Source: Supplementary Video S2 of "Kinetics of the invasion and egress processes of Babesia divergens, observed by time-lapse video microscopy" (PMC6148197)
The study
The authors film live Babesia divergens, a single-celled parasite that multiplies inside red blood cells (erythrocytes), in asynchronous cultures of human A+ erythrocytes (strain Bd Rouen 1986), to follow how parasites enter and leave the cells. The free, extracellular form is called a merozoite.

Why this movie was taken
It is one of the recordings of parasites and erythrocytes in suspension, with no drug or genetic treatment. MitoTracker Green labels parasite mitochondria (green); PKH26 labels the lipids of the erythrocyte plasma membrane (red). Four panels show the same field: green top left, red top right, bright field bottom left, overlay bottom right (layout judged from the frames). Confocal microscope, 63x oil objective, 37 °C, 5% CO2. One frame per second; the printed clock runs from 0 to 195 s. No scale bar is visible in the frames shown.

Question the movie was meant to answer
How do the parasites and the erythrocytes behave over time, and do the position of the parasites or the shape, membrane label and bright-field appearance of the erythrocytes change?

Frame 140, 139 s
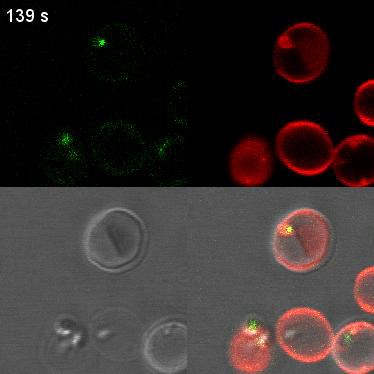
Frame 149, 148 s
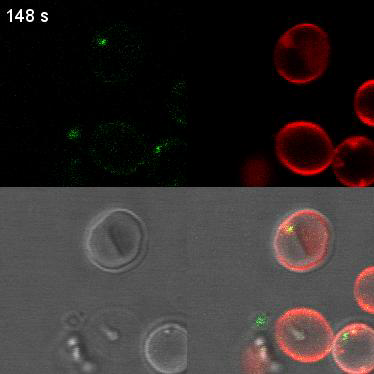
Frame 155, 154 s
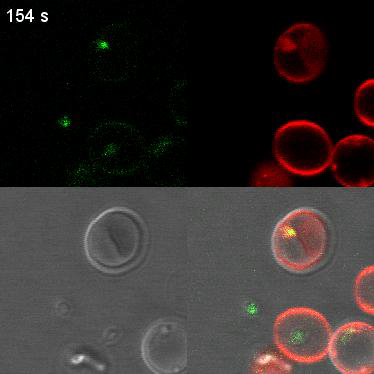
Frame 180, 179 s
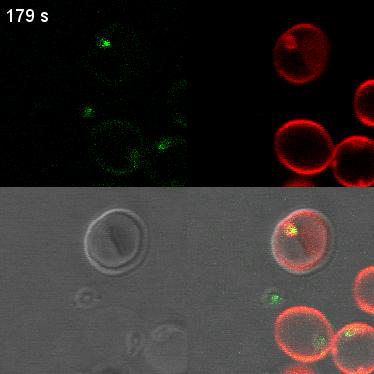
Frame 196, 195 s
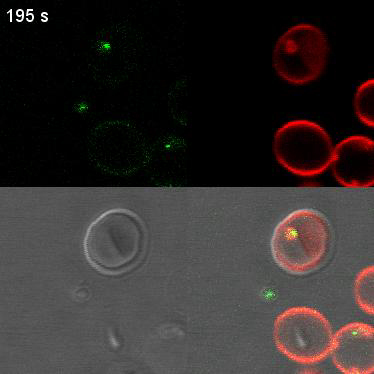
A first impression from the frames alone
The neighbour loses its contents slowly while its parasite stays inside. Seen: bright-field contrast falls between 162 and about 176 s, and the PKH26 outline remains. An oval body with MitoTracker signal becomes visible inside and is still there at 195 s. The first host lost its contrast within about 5 s, starting just after the first exit. Inference: permeabilisation and exit can be uncoupled, giving two modes of host lysis, or this host failed for its own reasons. The parasite may not have been ready to leave.

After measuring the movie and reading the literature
Infected red cell empties while parasite stays inside
In one film, one Babesia-infected red blood cell lost its contents over about 20 seconds without the denting and shrinking seen in normal escape, while a parasite stayed inside; because part of that cell was out of view, and emptying without escape is already known, this is one suggestive example.

First, what cannot be tested: about 15% of this cell's area and some 40% of its perimeter lie outside the picture, so a parasite leaving there would be missed. The finding rests on one cell in one movie, and none of five other movies repeats it.

In this film of untreated Babesia divergens, one infected red cell releases merozoites from about 7 s and its bright-field contrast falls within six to seven seconds. A second infected cell touching it fades much later. That fading is real: its bright-field rim drops from 31 to 9 units between 160 and 190 s, with a 10-90% width of 18-23 s, while the upper cell stays steady. Its PKH26 rim brightens by 25% while two controls do not change, as expected if light-absorbing haemoglobin left; that step is inference. The brightening takes only five to seven seconds, which speaks against calling the leak slow.

The visible membrane neither dents nor shrinks. A MitoTracker-positive body lies inside from the first frame, not only after lysis, and shifts by a few pixels. No new parasite appears in the visible surround during the loss, by a measure that does detect the first host's exits.

The claim of two modes of lysis does not follow: there is one event of each kind, and only one of two readouts differs in rate. In S1, three of 38 tracked cells lost contrast; all three were green-labelled and had free parasites nearby, one after visible shrinkage. In S7 an infected neighbour emptied, but after violent deformation and with a free parasite beside it. In S12 the neighbour stayed full. Partial egress through the hidden side is therefore a strong rival. Light or dye damage is untested here: the upper cell survives, but other ghosts are present, and some control tracks in S7 and S12 were inconclusive.

The source paper describes optical-density loss with PKH26 retention as a result of egress and counts retained parasites; its Figure 2 crops out and ends before this event, and Figure 6b draws the host paling after exit. The nearest paper, in the same species, already separates permeabilisation from escape with cytochalasin D and ASP3 inhibition. What remains new is at most one untreated cell that emptied without visible shrinkage and kept its parasite for 25-30 s. A wider field, an impermeant dye and a lower-light control would decide it.

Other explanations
1. Ordinary partial egress through the hidden side, a sister parasite retained: about 40%. For: about 40% of perimeter hidden; two-lobed green signal; 3 of 3 lysing S1 cells were associated with free parasites; source Fig. 5 shows about a third of parasites retained. Against: no contraction or dent in the visible part; nothing new in the visible surround.
2. Light- or dye-induced failure (a cause compatible with no exit): about 25%; untested. For: continuous scanning, two dyes; the right cell region already has very low BF contrast at frame 1, and a ghost with several parasites drifts in. Against: the newly invaded upper cell, 1 of 1 under the same light, does not lyse; in S1, 35 of 38 tracked cells keep contrast while tracked. S1 is a different recording and dose is not stated to match. No uninfected cell in S2 itself was followed as a control. In S7 one of three control boxes fell from 12.5 to 7.7 with the tracker drifting to the image edge, so that control is inconclusive, and one of two S12 boxes (34.4 to 20.9) likewise reached the edge.
3. Focus drift or bleaching: under 5%.
4. Trigger by the retained merozoite in the touching ghost: about 5%; it reaches the contact side about 165-170 s, after onset at about 161-163 s.
5. Substances from the first host: under 5%, untestable.

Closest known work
PMC12872469 (opened by passages; B. divergens, Nat Microbiol 2026) is nearest: cytochalasin D-treated parasites, induced to egress, permeabilise the red cell but do not escape, with ruffling, shrinkage and rounding; after saponin lysis parasites move only with calcium; ASP3 knockdown or inhibition leaves clusters in permeabilised cells; escape from lysed cells is scored. Permeabilisation to escape 1 +/- 2.4 s. Same: loss of host integrity separable from exit. Left as new: at most one untreated cell without visible shrinkage and with no escape in 25-30 s.
PMC6148197 (source, opened): optical-density loss and retained parasites, tied to egress.
PMC7565898 (opened by passages): stages; passages read do not report this.
PMC10002801 and PMC5612957: search openings only, not opened.

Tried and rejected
Focus or bleaching as cause (upper cell flat; PKH26 rises). The 152-153 s BF step as onset (shared by the upper cell). Contact from the touching ghost as trigger (too late). MitoTracker appearing only after lysis (present from frame 1). S1 track 52 as a repeat (shrinks, free parasites nearby). S7 as a repeat (deformed, exit not excluded). S12 as a repeat (no ghosting). PKH26 as support for a slow leak (its rise is fast). First host's red rise for rate comparison (focus step near 48 s). Automated cell tracking failed in S7 and did not reach S12; box tracking there was partly inconclusive.

